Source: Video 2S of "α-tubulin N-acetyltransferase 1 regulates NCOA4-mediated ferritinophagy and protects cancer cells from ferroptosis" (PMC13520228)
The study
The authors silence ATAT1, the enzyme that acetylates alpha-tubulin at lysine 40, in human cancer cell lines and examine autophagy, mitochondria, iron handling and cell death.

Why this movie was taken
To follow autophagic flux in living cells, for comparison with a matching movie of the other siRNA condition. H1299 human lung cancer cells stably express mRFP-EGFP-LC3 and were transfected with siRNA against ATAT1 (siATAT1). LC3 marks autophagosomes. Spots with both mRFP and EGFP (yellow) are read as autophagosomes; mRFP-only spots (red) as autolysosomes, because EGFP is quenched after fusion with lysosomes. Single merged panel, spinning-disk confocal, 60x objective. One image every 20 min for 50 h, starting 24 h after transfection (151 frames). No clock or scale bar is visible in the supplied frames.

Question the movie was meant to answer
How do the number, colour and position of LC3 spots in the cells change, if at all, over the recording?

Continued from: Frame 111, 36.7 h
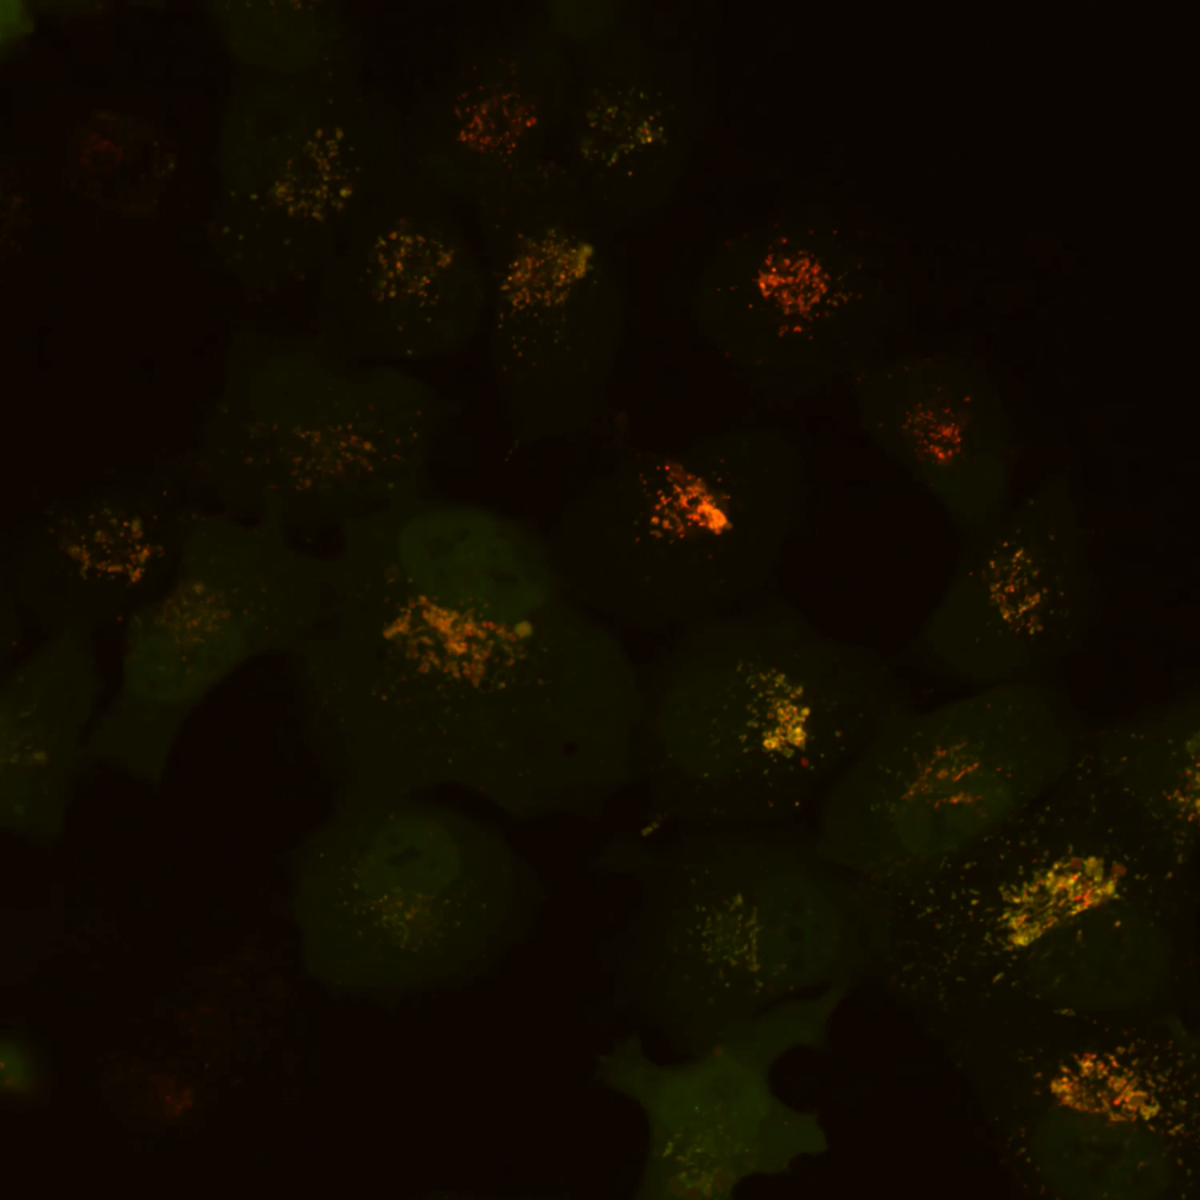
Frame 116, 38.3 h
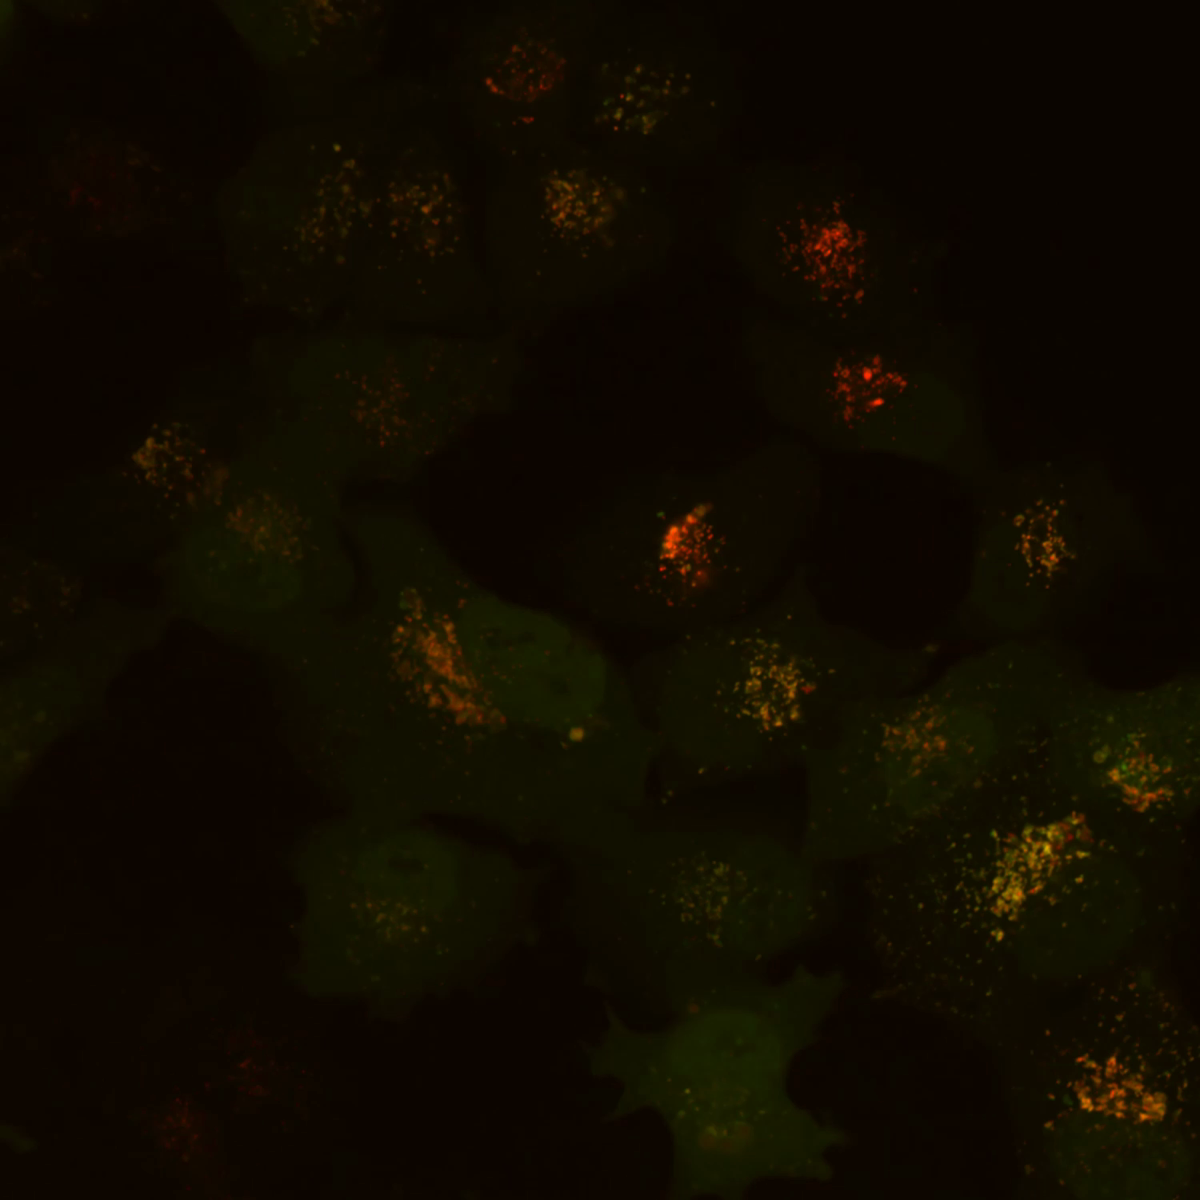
The cells rearrange LC3 compartments without clearing them, and inward clustering loosens in some. The dual-positive cell's compact upright cluster spreads from about 37 h into discrete autophagosomes that keep EGFP, so clustering does not ensure acidification. Its lower-right neighbour's rows become a looser patch, making the alignment transient.

In the large cell below and left of the central cell, the LC3 band turns from beneath the nucleus to beside it as the nucleus shifts. This supports repositioning of the nucleus relative to the microtubule-organising centre. A coarse dual-positive body stays at the nuclear margin, away from the band.

The mRFP-rich cell of the rightmost pair migrates from its partner and gains a few large, bright mRFP-dominant spots, probably autolysosomes clustering or fusing. The partner stays mixed, without clear further acidification. The central cell loosens, then recompacts its mRFP-leaning mass.

The top cell's remnant can no longer be followed; it left view without regaining LC3 spots or a spread outline. No followed cell visibly divides or dies.

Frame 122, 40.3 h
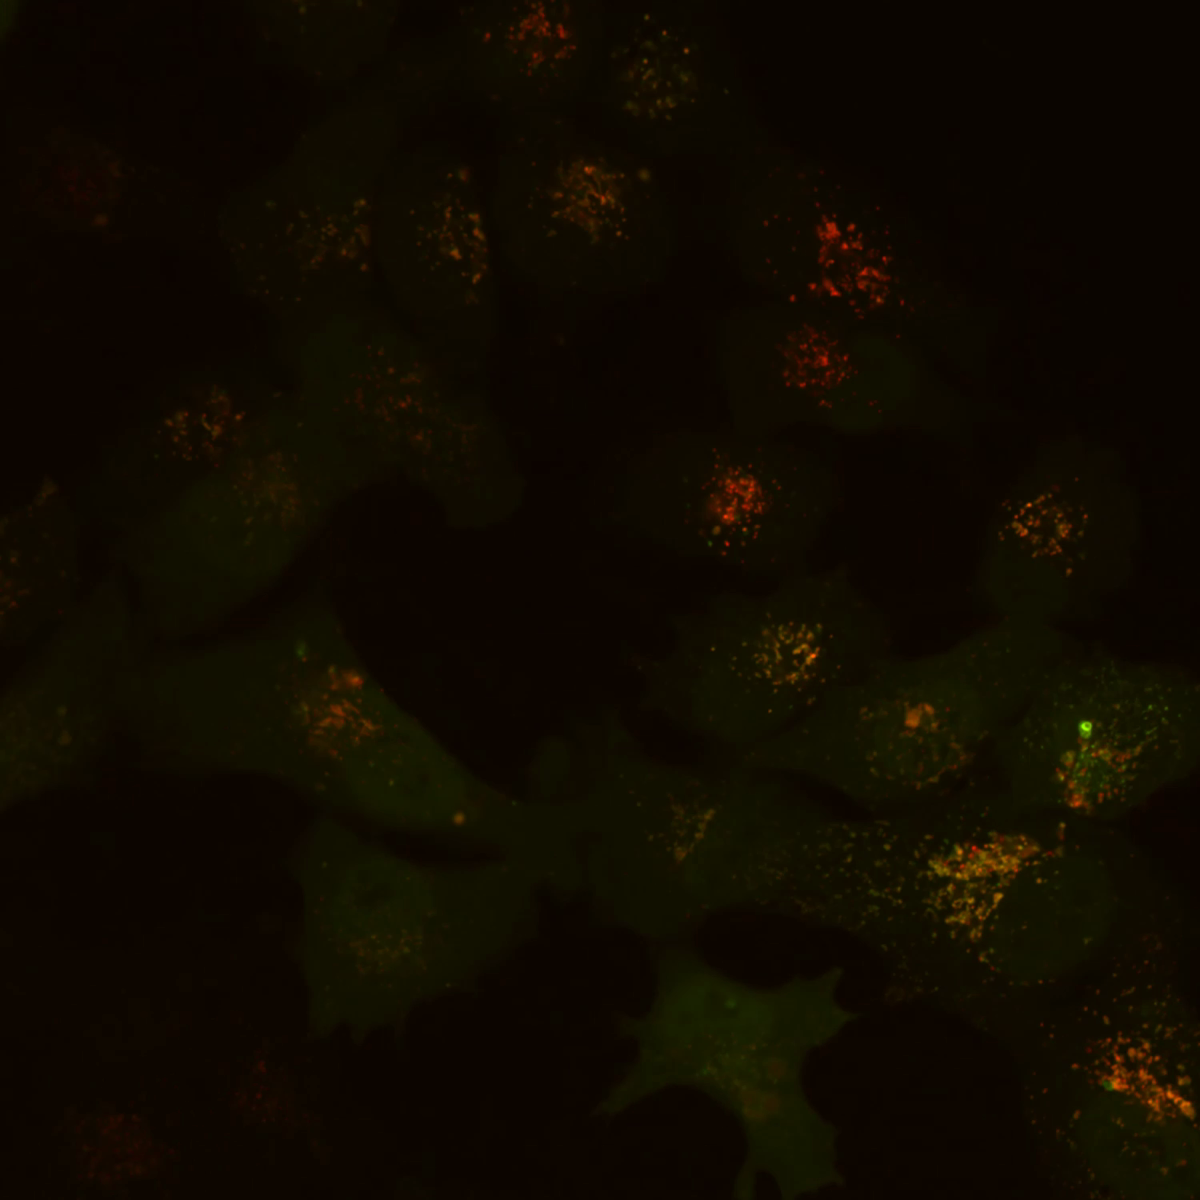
A few cells now make EGFP-dominant LC3 bodies, while autolysosome clusters continue to form and loosen. In the cell at the right edge, above the large dual-positive cell, one compact body is visible from 39 h and becomes very bright by 40 h, as a small ring with a darker centre against a dimmer sphere, beside mRFP-rich spots. Lysosomes there therefore still quench EGFP, so general loss of acidity is unlikely; LC3 on the rim of a non-acidic vacuole fits the ring, though newly made reporter could add to it. The top cell also became EGFP-dominant before collapsing, but through its whole cluster, and this cell remains spread. A smaller EGFP-rich body also lies at the edge of the LC3 patch in the large cell below and left.

In the mRFP-rich cell that left the rightmost pair, the large bright spots give way to finer ones, so they were probably reversible clusters rather than fused autolysosomes, though focus may contribute. The central cell's mass also loosens into a rounder, mRFP-dominant cluster.

The large cell below and left elongates as its band shortens into a smaller, mRFP-leaning patch, suggesting some clearance or redistribution. No followed cell visibly divides or dies.

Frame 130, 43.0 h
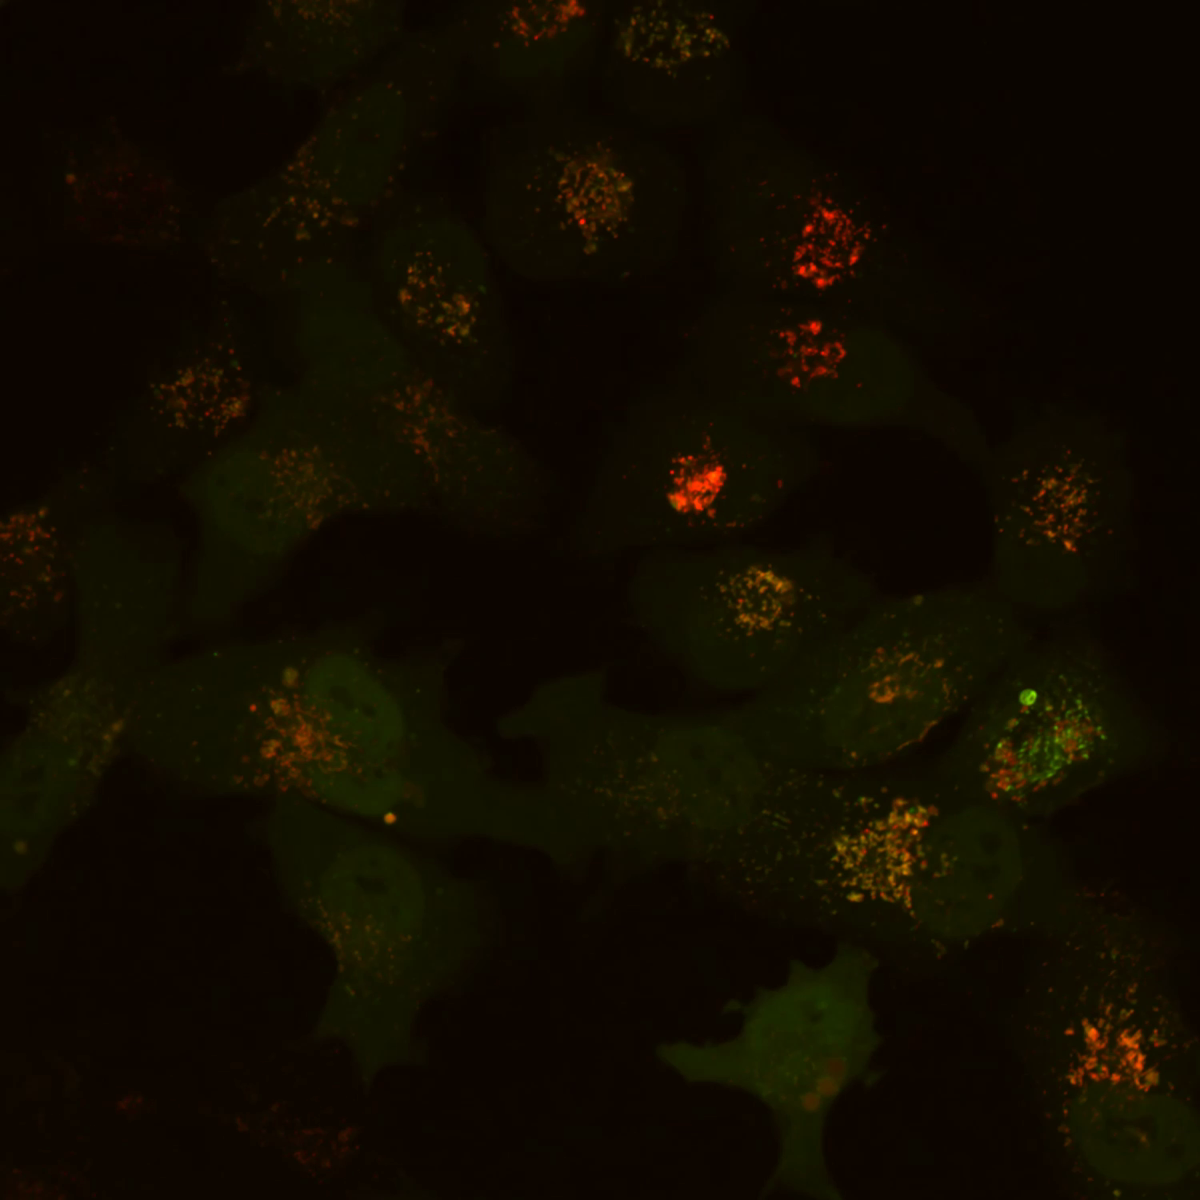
The central cell repacks its autolysosomes, reversing the loosening seen at 40.3 h. From about 40.7 h its mRFP-dominant spots draw together, ending as a coarse, bright mass, so inward transport and EGFP quenching persist while degradation probably still lags. The two mRFP-rich cells above it also look coarser, but only at the end, when nuclei also look crisper, so focus may contribute.

The cell with the EGFP-dominant body keeps two LC3 populations. The ring stays joined to the dimmer sphere until about 42 h, then the two overlap as one rounder body by 43 h, which favours LC3 around adjoining non-acidic vacuoles over a solid aggregate, though resolution leaves this open. Smaller EGFP-rich spots, first mostly peripheral, gather among mRFP-rich ones. They may be new autophagosomes arriving before acidification, or compartments that fail to acidify. Unlike the top cell, this cell has not collapsed.

Below it, the large cell's band rounds into a looser cluster beside the nucleus but stays dual-positive, so central delivery still does not ensure quenching. No followed cell visibly divides or dies.

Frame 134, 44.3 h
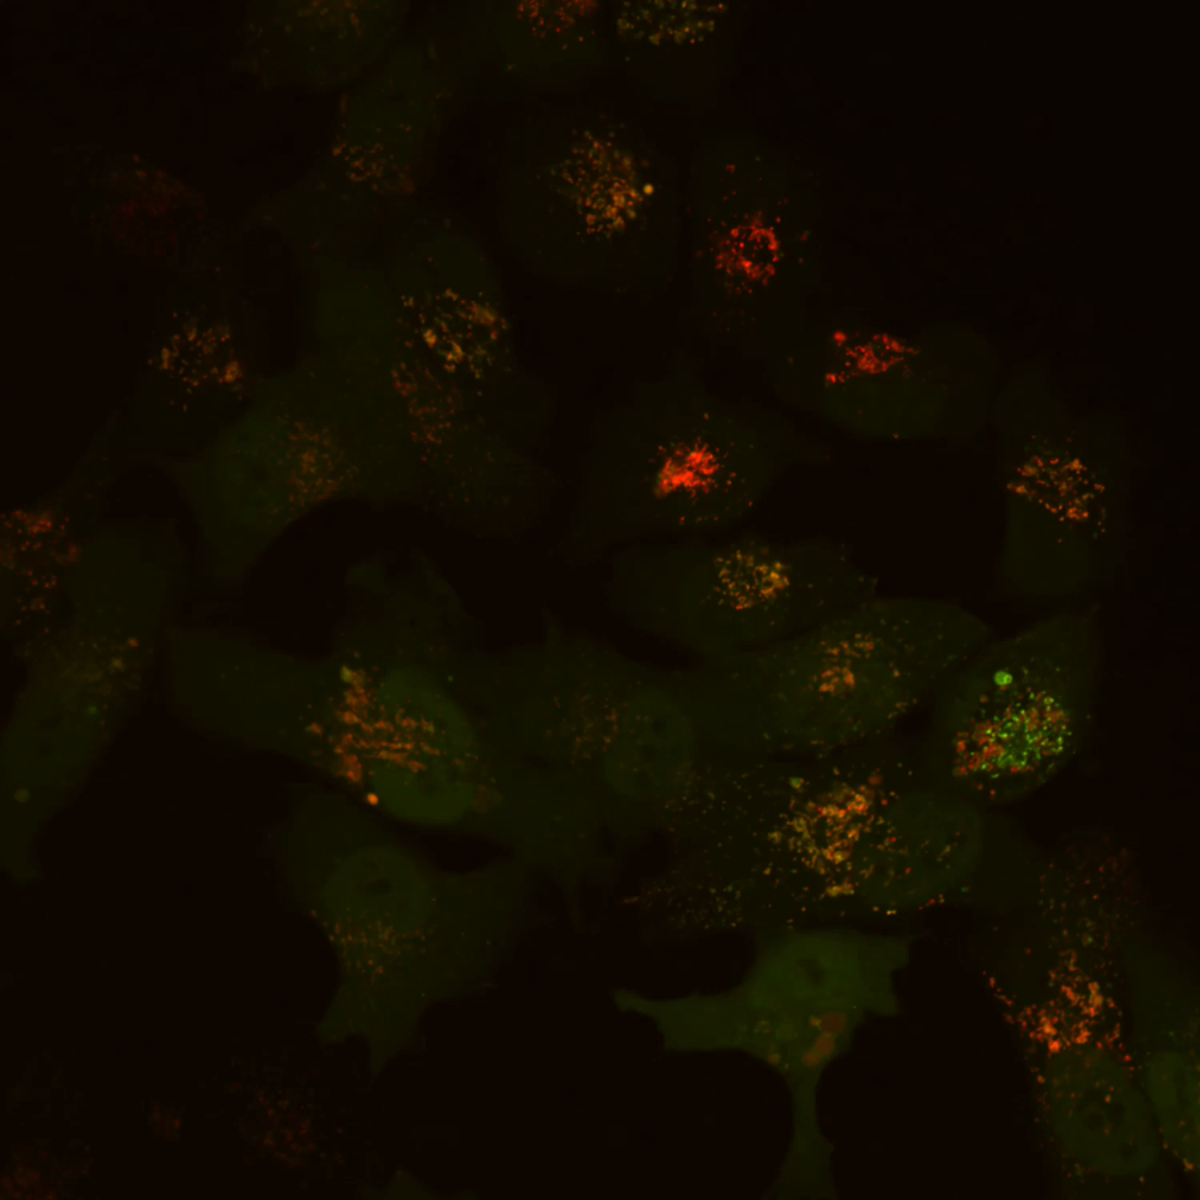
Autophagosome clusters keep changing shape as the cells migrate, with no general clearance. The two mRFP-rich cells above the central cell move apart. Their coarse spots last until about 43.7 h, then give way to smaller, dimmer ones, one cluster forming a ring and the other a flattened patch. Coarse spots in several successive frames make a brief focus error less likely; declustering is probable, and some degradation possible. The central cell loosens slightly, then regathers a compact mRFP-dominant mass, so acidification and inward transport persist.

In the cell with the EGFP-dominant body, that body and the smaller EGFP-rich spots remain, while mRFP-rich spots occupy mainly one side of the cluster. Acidic and non-acidic LC3 compartments thus still coexist.

The large left-hand cell spreads its patch into parallel rows beside and over the nucleus by 44.3 h, probably along microtubules, though motion during exposure could contribute. The large dual-positive cell loosens its cluster and may shift slightly toward mRFP. No followed cell visibly divides or dies.

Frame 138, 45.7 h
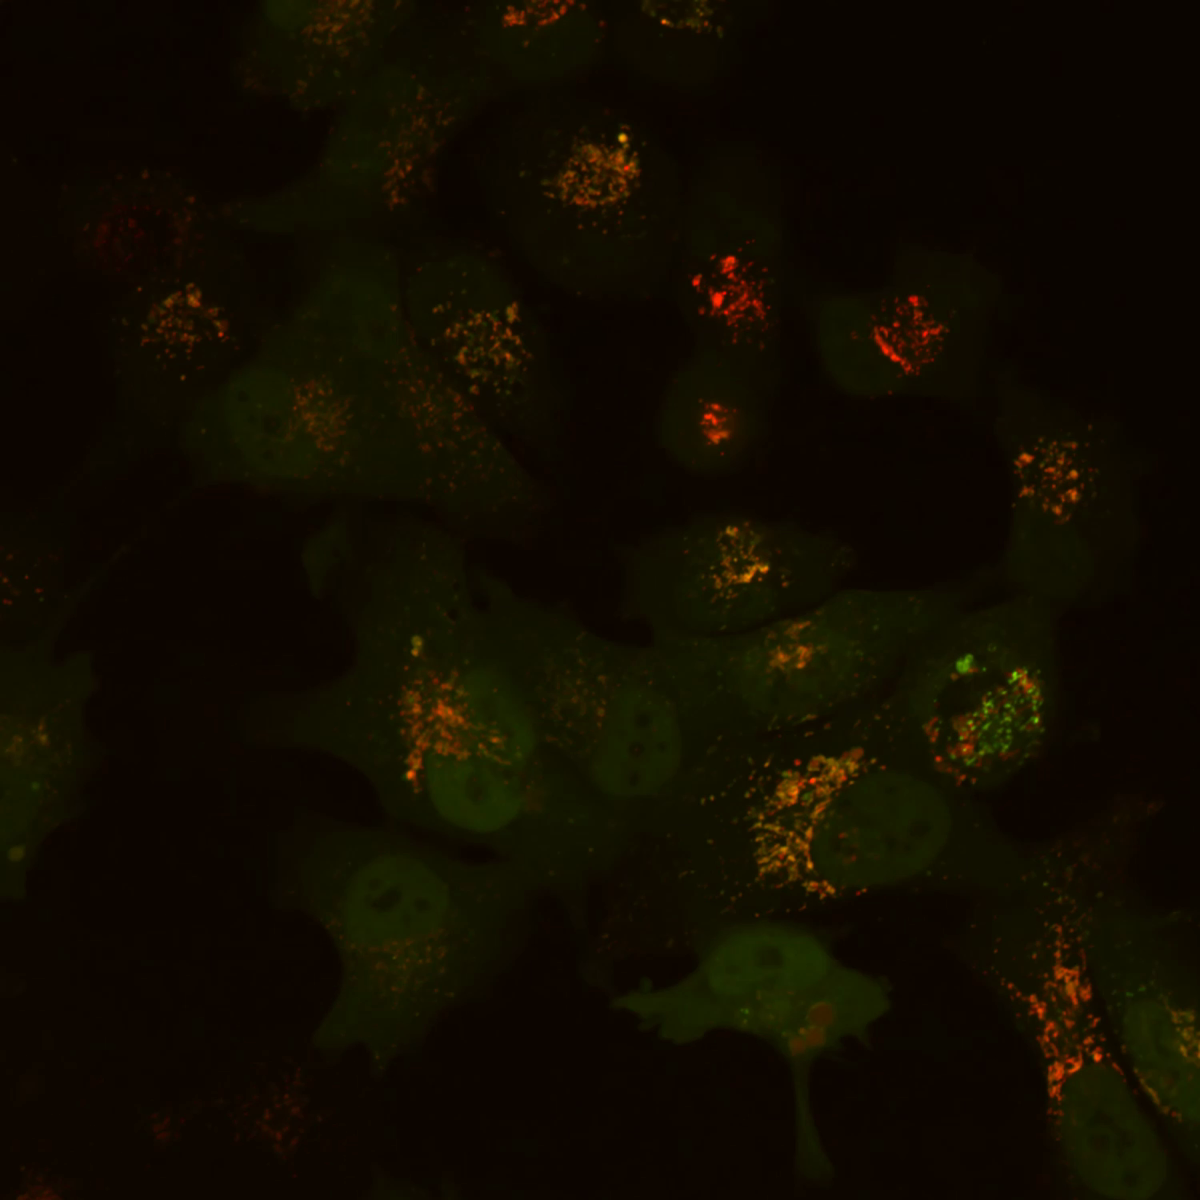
The central cell abruptly withdraws from its spread shape. It narrows gradually until 45.3 h, then within 20 min becomes a small rounded body, its autolysosome cluster shrinking with it but staying compact and mRFP-dominant. Mitotic rounding is a strong possibility: cells that divided around 15 h rounded as quickly, and some kept one or a few bright foci while round. Detachment or early collapse is not excluded. Some spots may have left the focal plane, so the smaller cluster need not mean clearance. It shows no EGFP-dominant phase like the top cell's.

The large left-hand cell's rows contract into one juxtanuclear cluster, so that alignment was transient and inward transport persists. The large dual-positive cell likewise gathers its scattered spots into a crescent against its nucleus, leaning slightly more toward mRFP, consistent with slow acidification.

In the cell with the EGFP-dominant body, the body again shows as two adjoining lobes and is less bright, while EGFP-rich and mRFP-rich spots still coexist. No followed cell visibly completes division.

